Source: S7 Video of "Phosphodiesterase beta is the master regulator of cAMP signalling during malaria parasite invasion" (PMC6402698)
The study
The authors use a conditional knockout in Plasmodium falciparum grown in human red blood cells (erythrocytes) to ask what PDEβ, a cyclic nucleotide phosphodiesterase, does in the blood-stage cycle. In the line PfPDEβΔcatHA, rapamycin activates a split Cre recombinase that cuts out the part of the gene encoding the catalytic domain; control cultures get DMSO.

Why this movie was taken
It is one of several recordings of merozoites, the small parasite forms released when a mature schizont ruptures, from rapamycin-treated or control cultures. This one is rapamycin-treated; excision was not checked in the individual parasite filmed. Single panel, greyscale transmitted light, no fluorescent marker; 100x oil objective, widefield. Methods: one image every 150 ms for 8 min after schizont rupture; the file has fewer distinct frames, about one per second. Printed clock runs from 0:00:00 to 0:08:02 (read as h:min:s). Scale bar 5 µm.

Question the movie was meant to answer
How do merozoites from a rapamycin-treated schizont interact with nearby erythrocytes, and does the shape of those erythrocytes or the position of the merozoites change over time?

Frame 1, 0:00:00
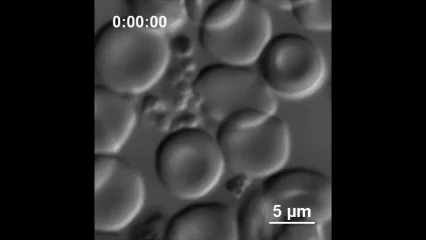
The schizont has just ruptured, and its merozoites lie loosely clustered in a gap between erythrocytes, several of them already against the edges of neighbouring host cells. The merozoites are the knobbly, roughly 1 µm bodies; no intact schizont remains around them. The compact dark body beside the cluster could be the residual body with its haemozoin, but without a marker I cannot be sure.

In normal *P. falciparum*, cGMP acting through PKG triggers egress, and cAMP acting through PKA is needed for invasion. A merozoite attaches, deforms the erythrocyte, reorients its apex, forms a tight junction and drives itself inside with its actomyosin motor, usually within about a minute. The host cell often then turns spiky (echinocytosis) and later recovers. Phosphodiesterases break down these cyclic nucleotides, so losing PDEβ's catalytic domain should disturb the level or timing of the signals. The film tests which invasion steps this parasite's merozoites still manage, assuming its gene was excised.

At this moment the erythrocytes are smooth-edged, several with a visible central dimple and none spiky. The cell bordering the cluster is somewhat irregular, but it is crowded by its neighbours, so a single frame cannot show whether merozoites are deforming it. No internalisation is evident.

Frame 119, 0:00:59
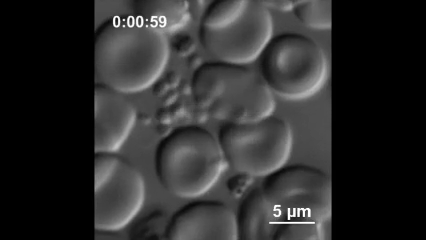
The merozoites are now engaging host cells: attachment and erythrocyte deformation, the early steps of invasion, appear to work in this parasite. Around 0:29 a merozoite sits in the cleft beside the erythrocyte overlapping the irregular cell. From 0:35 that erythrocyte bends beside it, and by 0:39 it has pulled out of the overlap and creased sharply. The crease opens again by 0:45, with the cell back in the overlap, then returns from 0:49 to 0:53 and softens by 0:59. Such repeated bending fits a merozoite that pulls and slackens through adhesins coupled to its actomyosin motor; in other work deformation comes in waves and is mostly lost when actin is blocked (PMC4344246). The same merozoite probably then moves on: a body lies between the two cells at 0:47, and by 0:59 the round neighbour's facing edge is drawn to a point there. Another merozoite dents that neighbour's rim beside the cluster from 0:39 to 0:54.

Other merozoites shift over the irregular cell, fading in and out, but transmitted light cannot place them inside or on top. I see no clear entry and no echinocytosis. Most merozoites remain clustered outside, so any block would probably act after deformation, though one minute is too early to decide.

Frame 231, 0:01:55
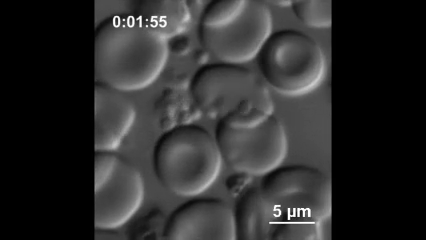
Merozoites keep making brief, forceful contacts, but the host membranes recoil without any entry I can make out. The round neighbour's pinched point persists to about 1:16 and is gone by 1:20, while the creased erythrocyte rounds up and slides back over the irregular cell. Meanwhile a few merozoites move along the irregular cell's lower margin; its end is drawn out beside one of them at 1:15 to 1:19, then springs back by 1:27. Such quick recovery fits a spectrin skeleton recoiling elastically once the pull stops, probably because adhesion was released before a tight junction locked it in.

Other attachments last longer. By 1:23 a pair of merozoite-sized bodies has settled over the irregular cell's lower margin, inside or on top unresolved; one jumps toward the overlap at 1:55, but only for about a second. Another merozoite keeps its hold on the round neighbour's rim beside the cluster and dents it for a moment at 1:52. Contacts with the large erythrocyte across the gap come and go between 1:19 and 1:46, so some attachments are weak, although drift may contribute. Nearly two minutes after rupture, most merozoites remain outside and no erythrocyte has turned spiky, which strengthens the suspicion of a block after deformation without proving it.

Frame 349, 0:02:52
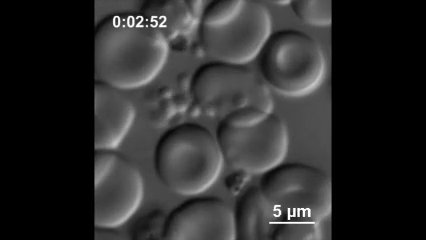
Forceful deformation is now rare, and the merozoites have mostly settled into attachment that leads to no entry I can make out. The one clear new encounter shows a merozoite crossing a whole host cell without committing to it. The erythrocyte that creased earlier buckles slightly on its near side at 2:05, a merozoite appears on its face by 2:10, passes along its lower margin and reaches the far edge by 2:24, which distorts under it. At 2:28 the merozoite comes off, and the outline is smooth again. It covered about 6 µm in 19 s. Gliding, rolling and drift cannot be told apart, but the local dents suggest it gripped as it went. A body then seen over the next erythrocyte, from 2:29 to 2:48, may be the same one.

Elsewhere, two merozoites hold almost the same place at the irregular cell's lower edge throughout, so some adhesion lasts even without visible pulling. A rounded body over that cell's lower margin also stays put, still unresolved as inside or on top. The merozoite on the round neighbour's rim returns to the cluster, which keeps rearranging, perhaps by Brownian jostling. Host cells remain without echinocytosis. Waning activity could reflect the short invasive life of normal merozoites as well as a signalling defect.

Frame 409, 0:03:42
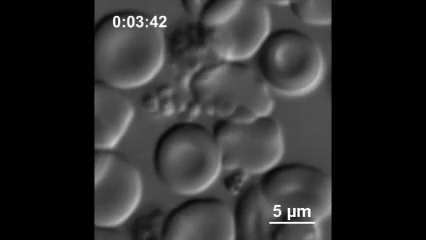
The two central erythrocytes have changed shape, but the change itself was not recorded. At 3:20 both still look much as before; the next image is at 3:42, and in it the irregular cell is lobed below while its partner has drawn back from their overlap with a notched upper edge. Twenty-two seconds is long enough for merozoites to pull on both cells or for echinocytosis to begin, so neither speed nor cause can be read from the film. Whether the lobes recoil or sharpen into spikes should help tell.

A large, blurred, pigmented mass also slides in between the two upper erythrocytes from 3:07 to 3:17 and covers the compact dark body. It had been lying at the edge of the field, and its blur suggests something floating above the cells, perhaps parasite remnants or another cell; I see no burst. The bright crease along the irregular cell's upper side begins to appear where this mass overhangs it, so that crease is probably shading or pressure from the mass rather than pulling by merozoites.

The body over the irregular cell's lower margin is fainter but still there, unresolved as inside or on top. Many merozoites remain clustered outside, and two still adhere at that cell's lower edge, consistent with attachment persisting without entry.

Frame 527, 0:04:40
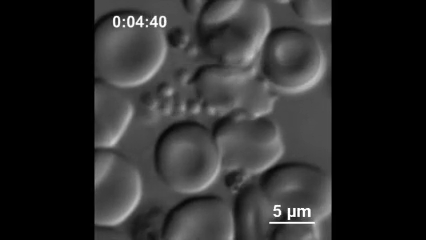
The two central erythrocytes now look as if they are entering echinocytosis. The irregular cell's lower lobes and its partner's notch persist almost unchanged through 4:20, unlike the earlier dents that recoiled within seconds. A small point then appears on the irregular cell's free edge by about 4:25, and by 4:40 that edge is jagged and its partner's side more angular. In other work such spiking follows rhoptry release into the host cell; it still occurs when the tight junction is blocked, but not when the earlier PfRh5–basigin step is blocked (PMC4344246). So these merozoites may have got as far as rhoptry release, while the spikes do not show that a parasite got in.

Active pulling may continue too: by 4:30 the irregular cell's other end is drawn to a corner near a merozoite-sized body. At 4:38 the blurred mass shifts off the gap and over the upper erythrocyte, whose sudden dark fold is therefore probably the mass seen through or pressing on the cell. Its move uncovers the compact dark body, with a small body beside it, in the place where it lay before. A row of merozoites stays along the irregular cell's lower edge, without clear entry.

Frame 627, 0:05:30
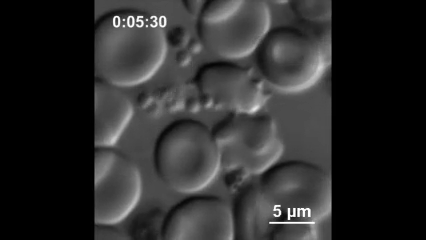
The irregular erythrocyte is now clearly echinocytic, and its partner is probably following. Points sharpen along the irregular cell's free edge by 4:47 and are still there at 5:30, while the partner develops a raised lobe and a fold that also persist. Such lasting spikes suggest a changed membrane rather than a passing tug. In other work calcium-free medium stops echinocytosis, but the trigger appears to be non-calcium rhoptry material delivered to the host (PMC4344246); nothing in this film reports either.

The upper erythrocyte and the round cell beside it are probably not reacting to merozoites at all. The blurred mass passes over them in turn: the upper cell's dark fold lasts only while the mass overlies it and is gone by about 5:08, the round cell's dimple looks distorted from 5:02 to 5:14, and the mass then moves off along the far side. Both cells regain their former look. The crease along the irregular cell's upper side also fades as the mass leaves, whereas its spikes stay.

Merozoites still line the irregular cell's lower edge without clear entry. The body over its lower margin is visible until about 4:58 and then lost as the cell's outline changes, so a hidden entry cannot be excluded. One loose body drifts away from the partner's far side between 4:52 and 5:12.

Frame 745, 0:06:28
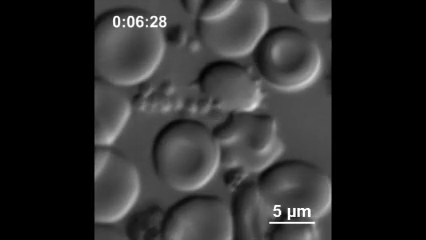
The two central erythrocytes are holding their echinocytic shape, so the host response now looks like a lasting change of membrane state rather than a series of pulls. The irregular cell keeps the spikes on its free edge and the small point facing the cluster, while its body looks slightly rounder and its upper side smoother by 6:28. Water loss or early sphering could do this, as could a small tilt. Its partner keeps its lobe, fold and angular side, which strengthens the case that it is echinocytic too.

The merozoites still do not visibly enter. Several stay along the irregular cell's lower edge while the rest jostle, and a body that comes close to the round neighbour at 6:18 has moved off by 6:28, leaving that cell smooth. Near the compact dark body, one loose merozoite-sized body wanders along the gap beside the irregular cell and is back at the cluster by about 6:05, with no host cell reacting. More than six minutes after rupture late entry is becoming unlikely, because P. falciparum merozoites stay invasive only briefly (PMC5719419).

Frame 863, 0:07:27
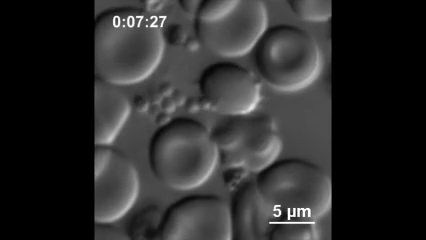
At least one merozoite can still grip and bend a host cell seven minutes after rupture, yet it too stays outside. It comes off the cluster toward the round neighbour at 6:38, is faint at 6:48, and touches that cell's edge by 6:58. At 7:08 the membrane beside it is notched and flattened; by 7:27 the notch has shallowed, but the rim is still slightly flattened under a merozoite-sized body on its outer surface. Adhesion and probably some motor-driven pulling therefore persist, although passive contact could contribute to so small a dent. Failure to enter is thus not simply failure to attach.

The irregular cell has become rounder but keeps short spikes, consistent with echinocytosis progressing toward a sphere. Its partner's corners have softened into rounded lobes, through further shape change or partly a focus shift. Neither has regained a smooth disc. About ten merozoites remain visibly outside, in the cluster and the row reaching the irregular cell, fitting a block after attachment and deformation, though merozoites left outside do not by themselves prove one and the knockout is unverified here.

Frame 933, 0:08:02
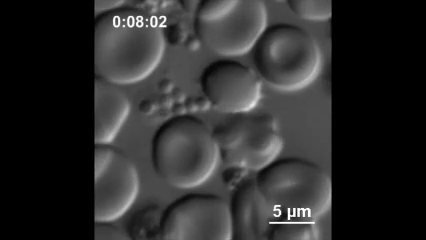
The last gripping merozoite lets go of the round neighbour without entering. By 7:33 it has shifted back toward the cluster and the rim it had flattened bulges smoothly; the edge stays smooth to 8:02, without spikes. Such fast recoil fits an elastic spectrin skeleton released from a weak hold, not one fixed by a tight junction.

The irregular cell remains rounded with short spikes and its partner lobed, so their probable echinocytosis outlasts the recording. About ten merozoites are still outside, jostling in the cluster or lined up to the irregular cell's edge. Grainy material has also drifted in beside the upper-left erythrocyte, too blurred to identify as merozoites.

Overall, these merozoites attach, deform and apparently provoke echinocytosis, but show no clear entry. In other work loss of PDEβ leaves PKA overactive and merozoites unable to invade (PMC8183823); if the gene was excised here, excess or mistimed cAMP–PKA signalling, with altered cGMP–PKG, could spoil the step from deformation or rhoptry release to junction formation and internalisation. Neither nucleotides nor junctions are visible here, and one brood cannot establish the cause.

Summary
Merozoites must attach to an erythrocyte, deform it, reorient, form a tight junction and drive themselves inside; in other work cGMP–PKG triggers egress and cAMP–PKA supports invasion, and loss of PDEβ leaves PKA overactive (PMC8183823). Here the freshly released brood reached neighbouring erythrocytes at once. From 0:35 to 1:27, host cells creased, pinched and recoiled, one of them twice within 20 s, as expected if merozoites pulled on an elastic spectrin skeleton and then let go. One merozoite crossed a whole erythrocyte between 2:10 and 2:28 and came off. Nothing was recorded from 3:20 to 3:42, and during that gap the two central erythrocytes became distorted. This distortion no longer recoiled: the irregular cell was jagged by 4:40 and clearly spiky by 4:47, its partner lobed and angular, so the first was echinocytic and the second probably so. By 8:02 the irregular cell was rounder and narrower with short spikes. A late contact bent the round neighbour at 7:08 but had released it by 7:33. About ten merozoites remained outside at 8:02, with no clear entry at any time.

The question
Partly answered. Merozoites from this schizont touch erythrocytes and appear to deform them, with some attachments lasting minutes, but I saw none clearly enter. Host shape does change: brief dents at 0:35–1:27, lasting distortion by 3:42, and spikes from about 4:25 to 8:02. Merozoites shift between cells, yet many stay in the cluster and along the irregular cell's edge. This fits a block after deformation, before or during internalisation. Echinocytosis also occurs when only the tight junction is blocked (PMC4344246), so the spikes would fit a block as late as junction formation. The evidence is limited. In a mock-treated recording of the same study four erythrocytes turn spiky, two of them rounding up much as here, and several merozoites stay outside throughout, so neither sign marks the knockout; entry was hard to make out in the mock frames examined too. A body over the irregular cell's lower margin from 1:23 to 4:58 could not be placed inside or on top, so hidden entry is possible. Excision was unverified, so PDEβ loss is not established as the cause.

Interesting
1. The irregular cell narrows from roughly 9 to 6.5 µm and rounds, whereas the round neighbour, pinched at 0:59–1:16 and dented again at 7:08, stays smooth. Deformation alone therefore does not provoke echinocytosis; rhoptry release may be needed, as other work suggests (PMC4344246). The shape change is fairly certain, the mechanism a guess, and tilt may contribute. A rhoptry-discharge marker with volume imaging would test it.

2. Most merozoites stay grouped for eight minutes, ending as a cluster and row of distinct rounded bodies. They may adhere to each other or to leftover membrane, or disperse poorly. Mock-treated broods also leave loose groups outside, though those look more spread out. Counting merozoites left outside in many DMSO and rapamycin broods would show whether the grouping is abnormal.

3. A large blurred mass drifts across the field, over the gap between the upper erythrocytes from 3:07 to 4:37, then over the upper cell, the round cell beside it and away by 5:40. It makes each cell look folded in turn. This is probably an out-of-focus floating object rather than a second rupture. Whether it touched the irregular cell during the unrecorded 22 s, and so contributed to its distortion, is unknown. Imaging isolated, DNA-labelled schizonts in three dimensions would resolve it.

